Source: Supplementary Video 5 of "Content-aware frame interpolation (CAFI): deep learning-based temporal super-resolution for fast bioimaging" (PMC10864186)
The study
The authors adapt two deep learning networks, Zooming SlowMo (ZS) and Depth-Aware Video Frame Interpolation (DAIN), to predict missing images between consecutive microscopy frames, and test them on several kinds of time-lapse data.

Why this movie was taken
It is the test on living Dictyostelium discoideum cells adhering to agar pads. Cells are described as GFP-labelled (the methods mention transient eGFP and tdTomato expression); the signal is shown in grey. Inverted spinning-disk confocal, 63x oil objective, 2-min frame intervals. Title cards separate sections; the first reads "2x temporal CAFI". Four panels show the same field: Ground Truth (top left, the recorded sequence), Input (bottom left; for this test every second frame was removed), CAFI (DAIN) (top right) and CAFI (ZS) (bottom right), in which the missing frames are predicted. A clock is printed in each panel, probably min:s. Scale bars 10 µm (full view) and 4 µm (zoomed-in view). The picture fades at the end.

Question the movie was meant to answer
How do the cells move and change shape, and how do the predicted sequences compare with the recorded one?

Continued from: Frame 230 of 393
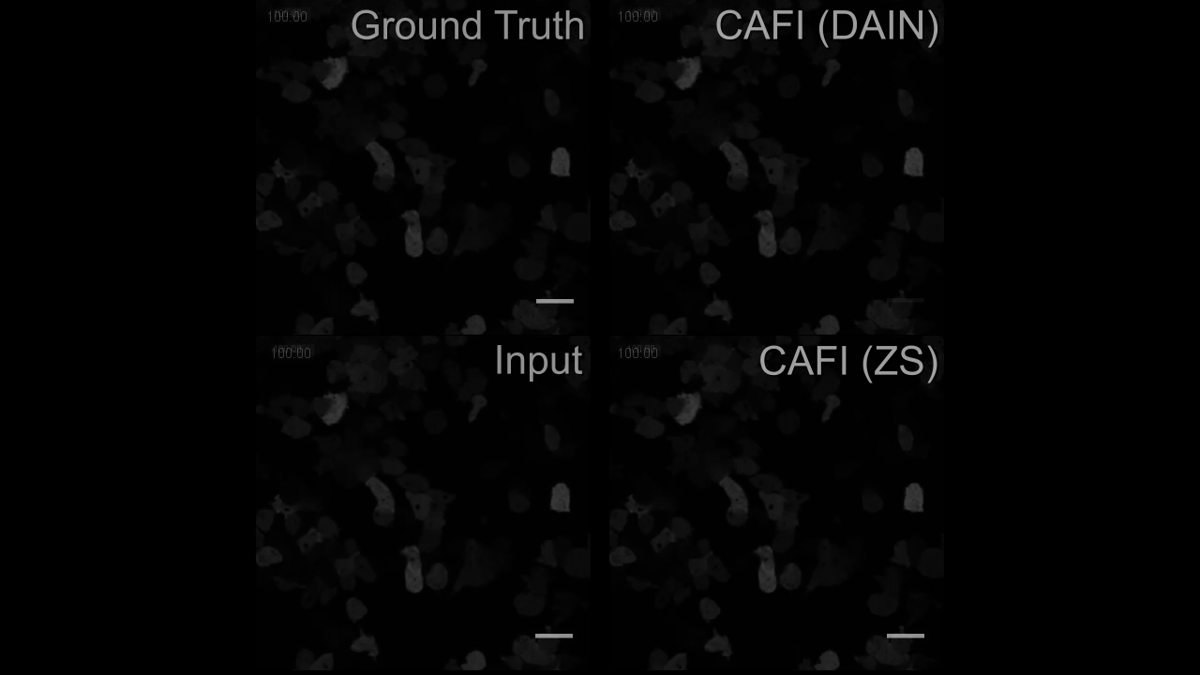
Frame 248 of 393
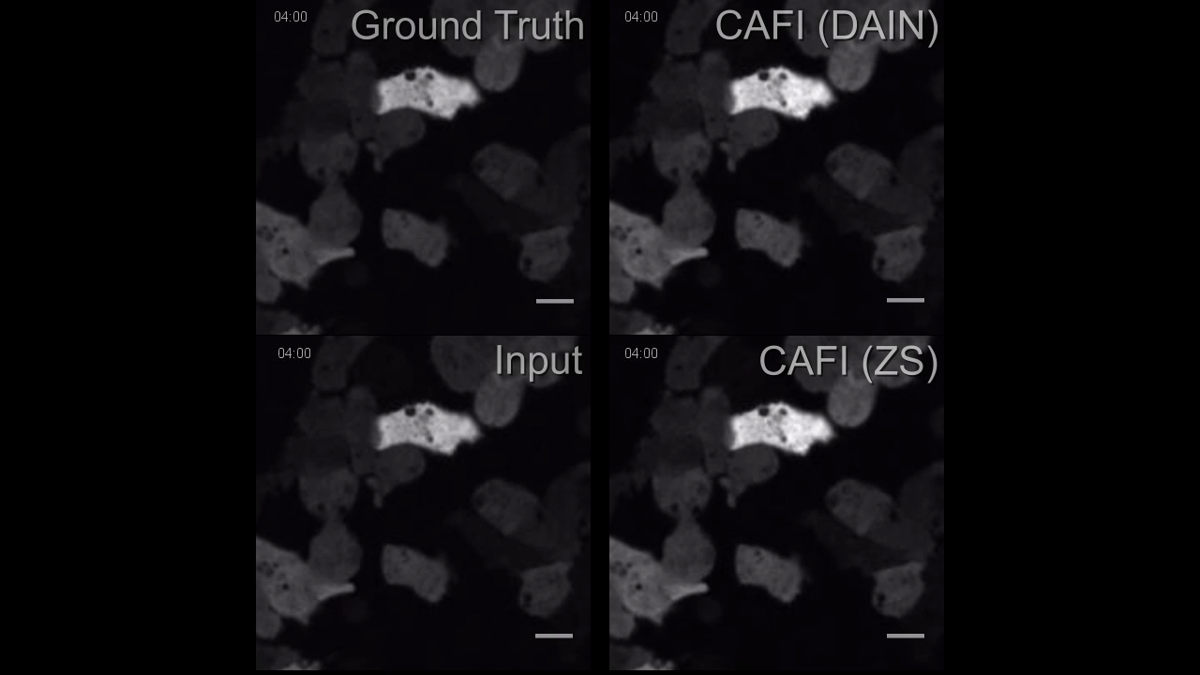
The amoebae are remodelling their edges over minutes. After the cut the clock restarts at 00:00, probably on an enlarged part of the same recording, so this is not new behaviour after 100 min. The brightest cell arches, then lengthens from about 9 to 11 µm by 4 min, while a pointed corner at 2 min shortens into a jagged margin. This fits a brief pseudopod being replaced by several competing actin protrusions.

That cell goes from one conspicuous vacuole to at least two, plus smaller spots. The cell at the margin seems to show a large vacuole only at 2 min, then several small ones, and by 4 min a thin arm about 4 µm long. Contractile vacuole filling and emptying could explain this, but so could macropinosomes or movement through the confocal section.

Two dim bodies taper to a narrow neck, either a loosening contact or, less likely, cytokinesis.

At 2 min both networks blunt the pointed corner and miss the marginal cell's large vacuole, which cannot be inferred if it is absent from both retained images.

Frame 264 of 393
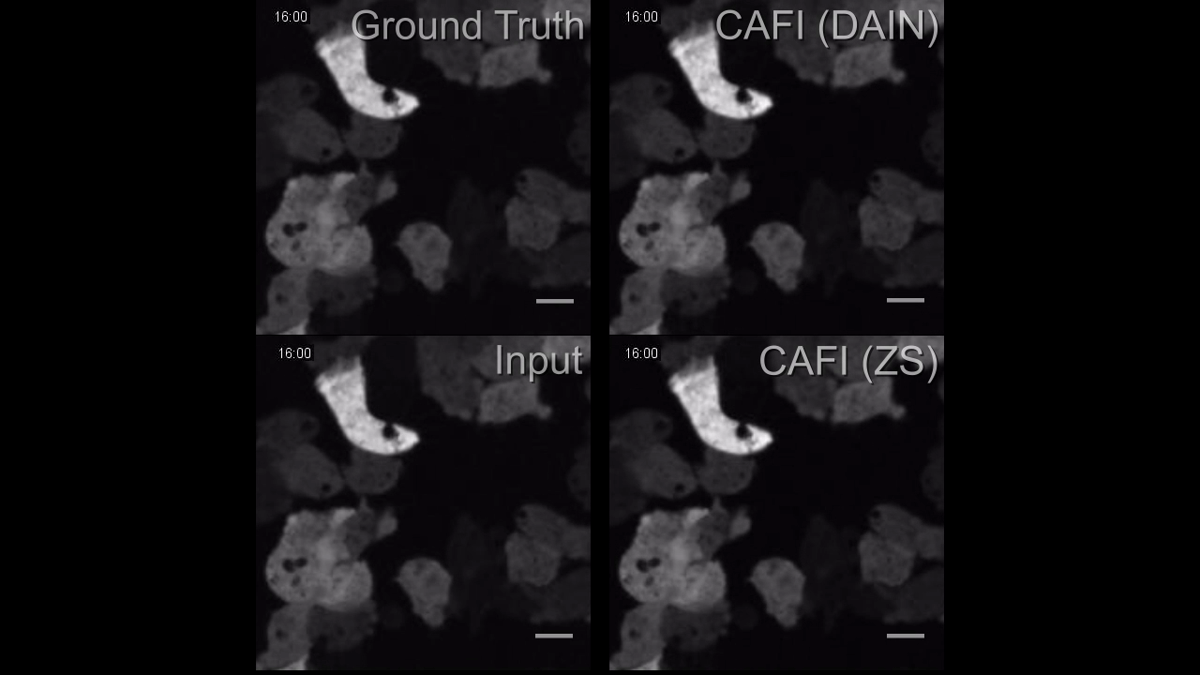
The brightest amoeba changes direction by building a new front. It is still a rod at 8 min, but a thin point already rises from its tapered end, and by 10 min this is an arm standing almost at right angles. By 16 min the arm is about 8 µm long and holds much of the cell, while the old rounded end narrows. Actin protrusion has probably shifted there, with myosin II drawing in the rest. The same turn occurred in the full view, confirming the replay. A dark round space nearly 2 µm wide, which opens as a notch in the bend at 10–12 min and is rounded by 14–16 min, could be a closing cup or a vacuole.

The marginal cell's arm extends around a dimmer neighbour, which appears flanked by brighter cytoplasm at 12 min. That neighbour remains distinguishable at 16 min, favouring crawling over or around it rather than engulfment. The two necked bodies part by 6 min, without settling whether they had divided.

At 10 min both networks miss the projecting, knobbed tip of the marginal cell's arm; at 14 min ZS especially blurs this contact.

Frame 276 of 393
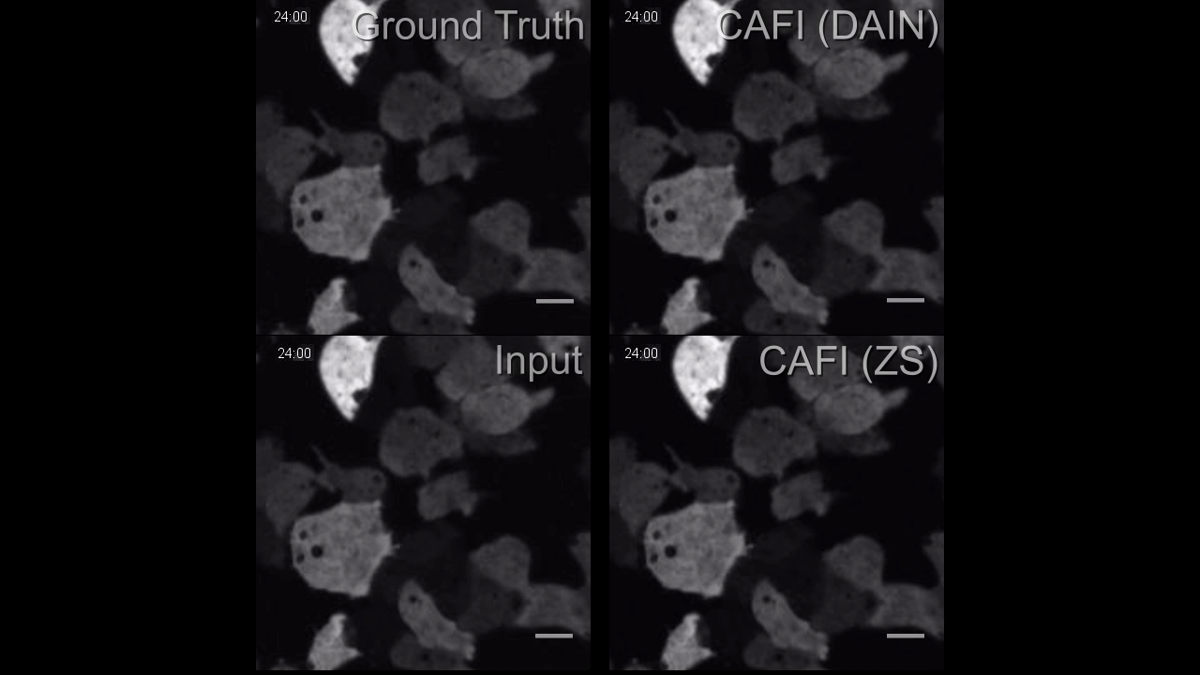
The brightest amoeba now completes its turn by emptying the old rear into the new front. Its curved tail straightens and shortens between 16 and 24 min, and the trailing tip withdraws roughly 7 µm as much of the cell leaves the enlarged field. This fits a lasting actin front with myosin II contracting the rear. The dark round space stays enclosed in the tail through 20 min, favouring a vacuole over a closing cup. By 24 min a notch lies near the tip, possibly a discharged vacuole or just a fold in the edge.

The dim neighbour pulls away from the marginal cell by 20 min, arguing against engulfment. The marginal cell then shifts slightly toward its spiky side, while its larger vacuoles gather opposite, suggesting weak polarity.

At 18 min ZS erases the tail vacuole and DAIN leaves a pale ghost beside a dark copy. Both misrepresent the departing neighbour, whose contact changed faster than the retained images sampled.

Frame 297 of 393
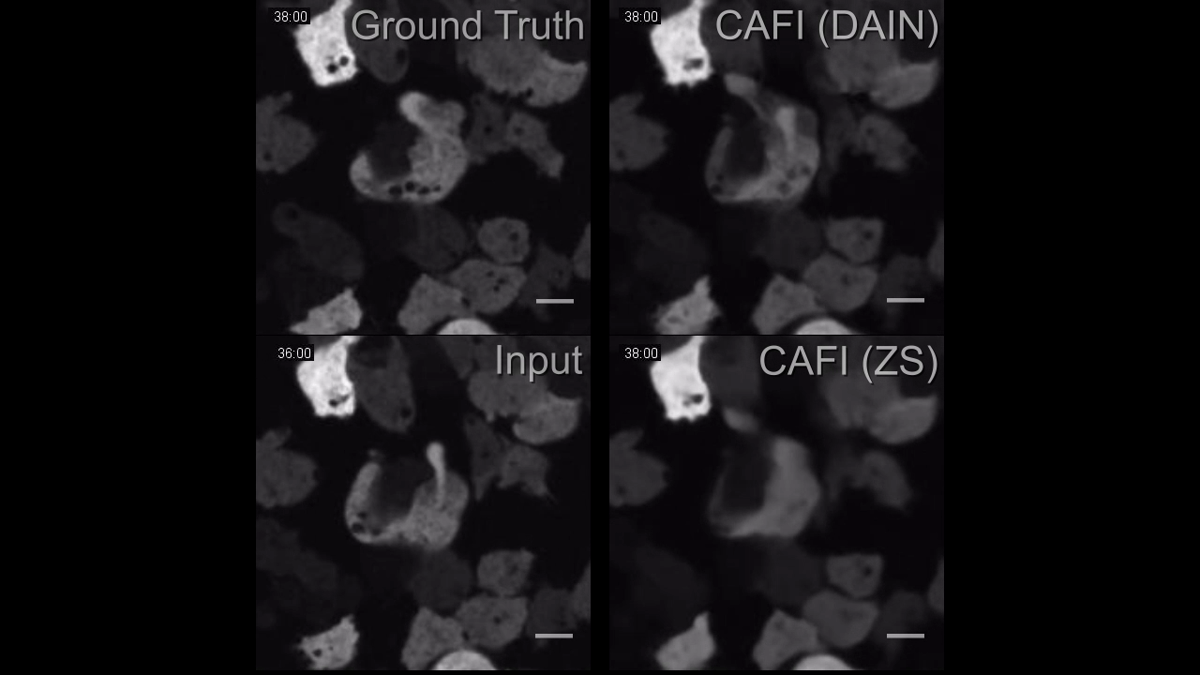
The marginal amoeba splits its front and wraps around a faint body. At 24 min it is broad, with its spiky edge opposite its vacuoles. From 28 to 32 min that edge becomes hollow between two arms, and by 36–38 min they form a deep U, one arm bending over a gap about 5 µm wide. Actin was probably driven at both flanks while the middle was held back. Faint signal in the hollow suggests a dim neighbour, so crawling around an obstacle or a phagocytic-like attempt fits. A macropinocytic cup is possible, but in other work these usually close within a minute or two. No closure is seen, so uptake is unproven.

The cell's vacuole, nearly 2 µm wide at 32 min, is gone by 34 min, consistent with contractile vacuole discharge or leaving the section. By 38 min several small ones line the base of the U. Nearby, a cell draws in its thin tail between 26 and 34 min.

At 38 min DAIN breaks and duplicates the moving arm, and ZS smears it, leaving a detached tip.

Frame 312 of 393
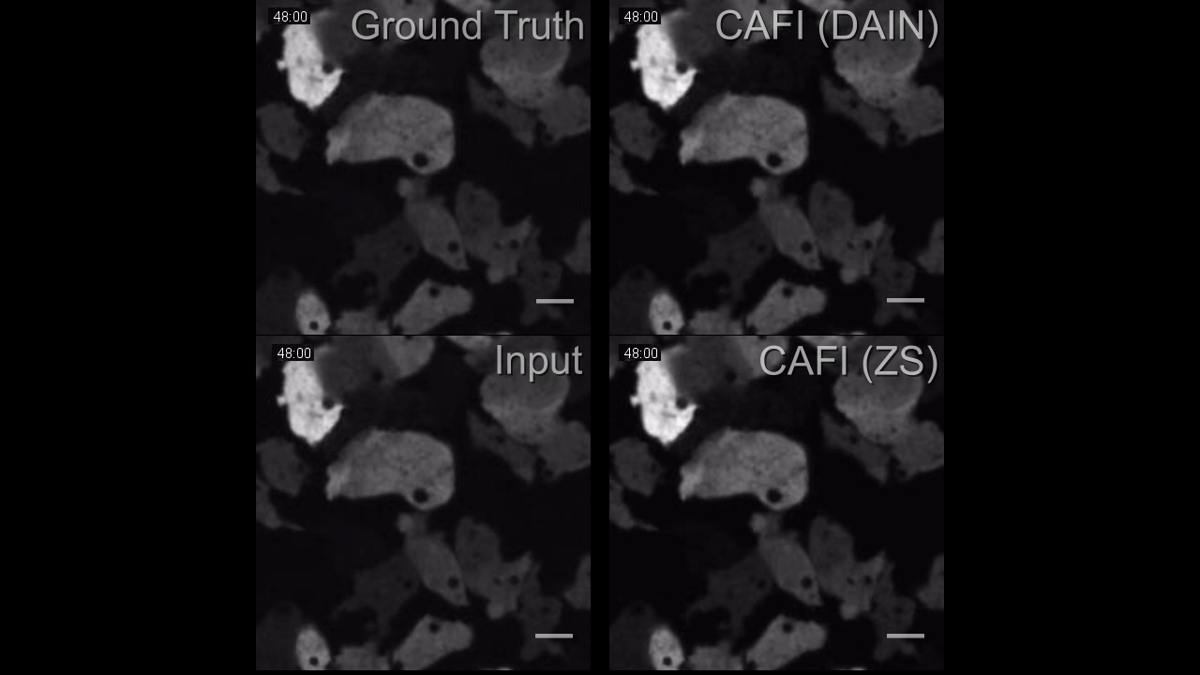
The marginal amoeba abandons its U and gathers its cytoplasm into one body. By 40 min one arm has largely withdrawn and the hollow opens sideways. The other arm's knobbed tip reaches the brightest cell and touches it at 42 min, then is drawn in by 44 min, so this first contact leads to no lasting attachment. By then the hollow has filled and a dim body lies outside the broad edge. This makes engulfment unlikely and fits crawling over or around a neighbour, though the neighbour's identity is uncertain. A lobe left at the opposite side shortens by 46 min, probably through myosin II contraction. By 48 min the cell is about 14 µm long, with a jagged end opposite its vacuole, yet its body has shifted only a few micrometres.

Several small vacuoles give way to one nearly 2 µm wide. Contractile vacuole bladders filling or merging would explain this, but two-minute sampling cannot show fusion.

At 42 min both networks lose the knob and its contact; DAIN keeps a few of the small vacuoles and ZS hardly any. At 46 min they keep a softened lobe instead of the compact, notched cell, and ZS smears the dim neighbours.

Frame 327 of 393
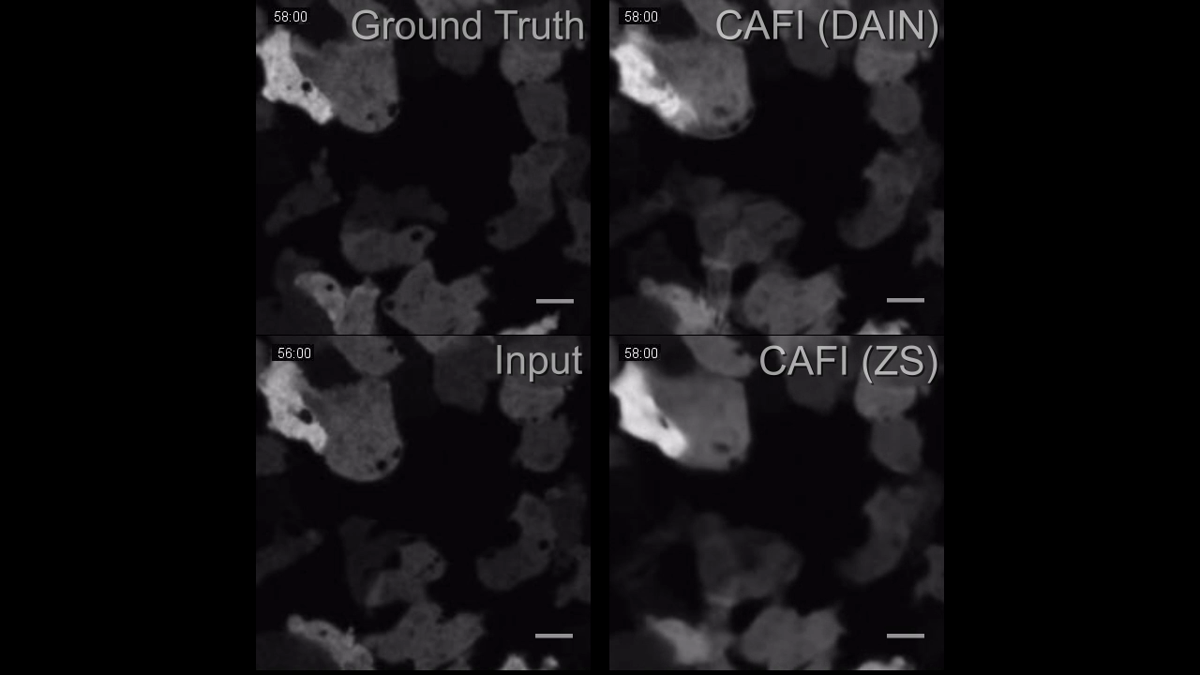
The marginal amoeba turns from reshaping in place to crawling, with its vacuoles at the back. From 48 to 58 min its jagged side advances to meet the very bright cell, the same amoeba that turned at 10–24 min, while the opposite end rounds up and follows by roughly 6 µm. That fits actin protrusion in front and myosin II cortical tension behind. The brightness step between the two stays sharp after contact by 50 min, so their cytoplasms have not mixed and fusion is unlikely.

At the rear, one vacuole becomes a cluster by 50–52 min, one large space at 54 min, and smaller ones by 56–58 min. In other work contractile vacuoles sit at the rear of migrating cells (PMC9344532) and, in cells placed in water, last under two minutes on average before emptying (PMC7262877). Successive images could therefore show different fillings; merging and discharge are plausible, though movement through the section remains possible.

Below, the spindle-shaped cell becomes star-shaped, then compact. Lower still, two similarly bright cells meet at 54 min with a seam between them and form one broad, spiky outline of about 55 µm² by 56–58 min. At 54 min both networks show several rear vacuoles instead of one. At 58 min they stretch false bridges between lower cells, DAIN most strongly, which would be misread as contacts.

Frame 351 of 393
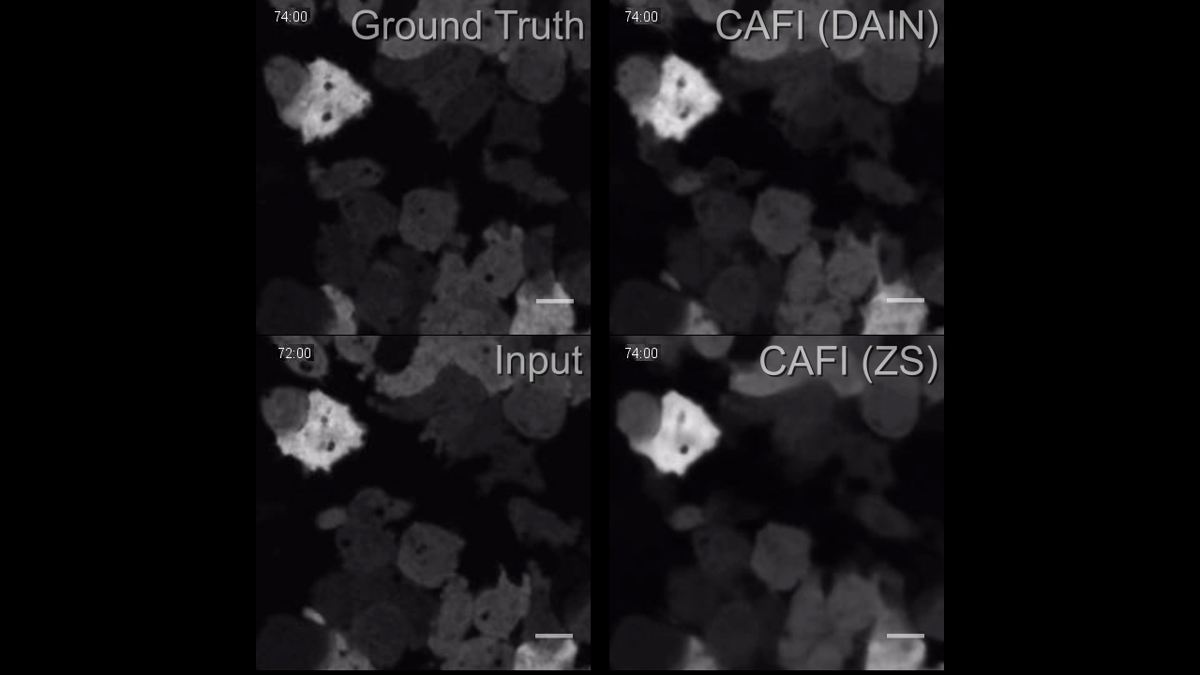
Two amoebae that had been pressed into one outline come apart again. The broad lower body stays spiky on one side through 64 min. By 66 min a cleft appears, and by 68 min two similarly bright, ruffled bodies of about 25 µm² each lie side by side. Through 74 min they change shape separately, the vacuole-bearing one sprouting points. Division was a possibility, but two cells of matching brightness had met here at 54 min, each part is the size of an ordinary single cell here, and no rounding precedes the cleft; in other work dividing cells stop migrating and become spherical before they elongate and furrow (PMC7156592). Separation of two overlapping cells fits better, though without a nuclear marker division is not excluded.

The marginal amoeba slips past the very bright cell and out of the field, its narrowing, vacuole-bearing end leaving last, which supports those vacuoles being at the rear. The bright cell compacts smoothly by 64–66 min, then regrows many small points without one front.

Nearby dim cells pack into a rounded, probably overlapping cluster; one brighter member shrinks after 68 min and is gone by 72 min, perhaps sliding out of the section. No streams form.

At 70 min ZS nearly erases this member; at 74 min DAIN draws a thin strand absent from the recording.

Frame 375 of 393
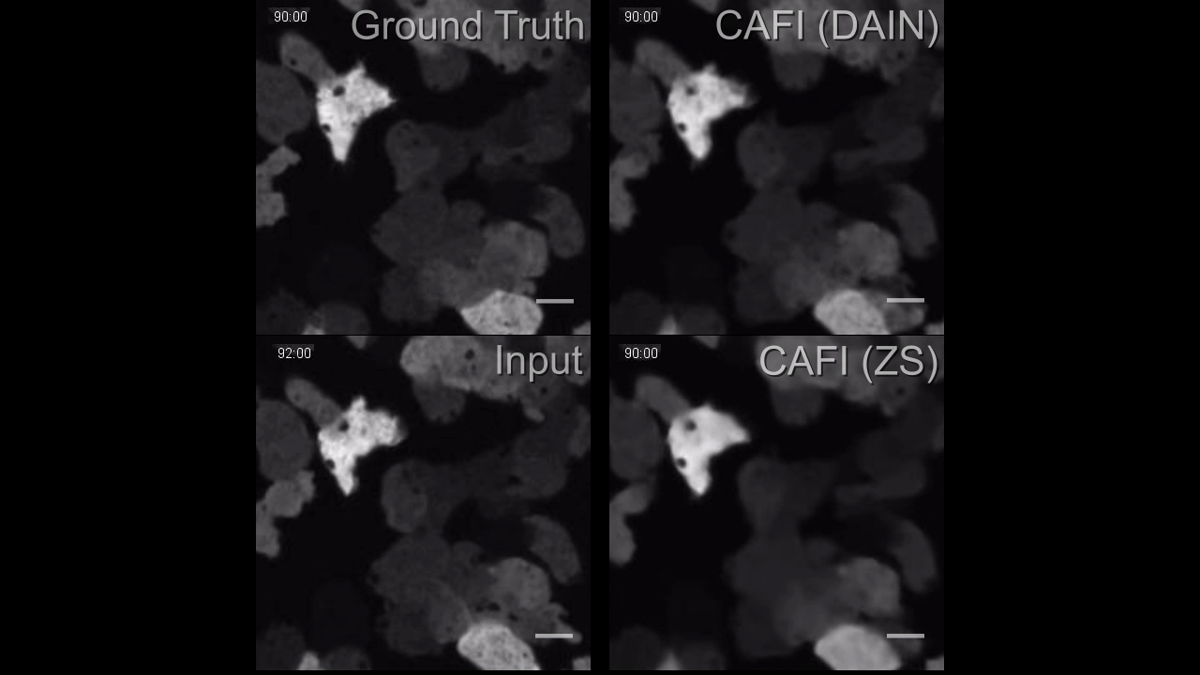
The very bright amoeba turns by growing a new front from its flank. It frees itself from most of its contact with dim neighbours by 80–82 min and is a spindle through 84 min. A sharp point then appears on its side at 86 min and becomes a broad arm by 90–92 min as the cell's opposite end narrows. Actin protrusion probably won there after many small points had competed. Two vacuoles lie away from the arm by 90 min, consistent with a new rear. A dim cell touches it again from 84 min, but the brightness step stays sharp.

Of the two cells that parted at 66–68 min, the vacuole-bearing one stands clear at 78–80 min, while its partner becomes hard to tell from the similar cells packed beside it. By 84–90 min they and nearby cells crowd into an overlapping mass. The bright cell below loses its spikes, becoming a smooth oval while shifting a few micrometres. No streams form.

At 82 min both networks blur the separate lower cells. At 90 min they capture the turn but ZS smooths its jagged edge, and DAIN adds a dim body beside the oval cell.

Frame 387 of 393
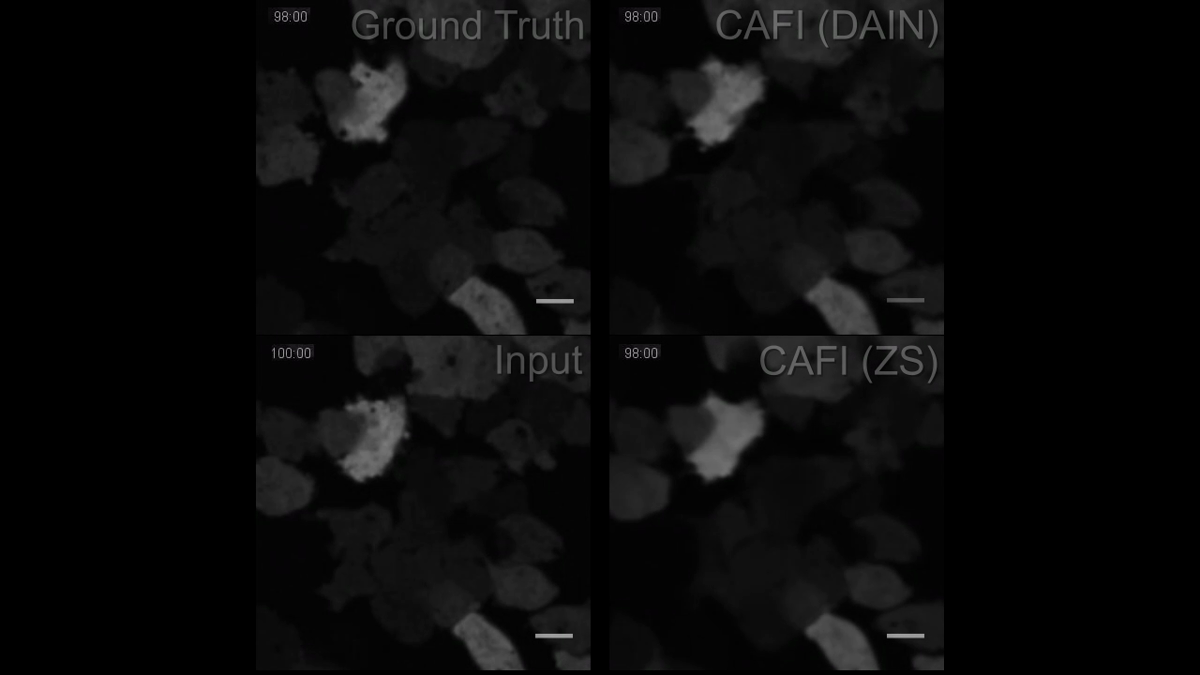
The very bright amoeba gives up its new arm and wraps around a neighbour. The arm reaches outward and forks by 96 min, while the old tail, narrow at 92 min, becomes blunt at 94 min and spiky at 96 min, so protrusion has restarted there. By 98 min both ends have been drawn into a compact body, probably by myosin II contraction as actin support for the arm faded. A dim rounded cell presses into its side. Their boundary is graded at 98 min but clearer in the retained 100-min image, favouring overlap over fusion; engulfment is not shown.

Below, the smooth oval cell lengthens into a rod that is partly leaving the field. The vacuole-bearing cell of the earlier pair crawls out of the crowded mass as a lens-shaped body, so that packing, too, was a temporary overlap. No streams have formed.

At 94 min ZS sharpens the blunt tail into a point; at 98 min both networks miss the graded overlap. The dimming is the closing fade.

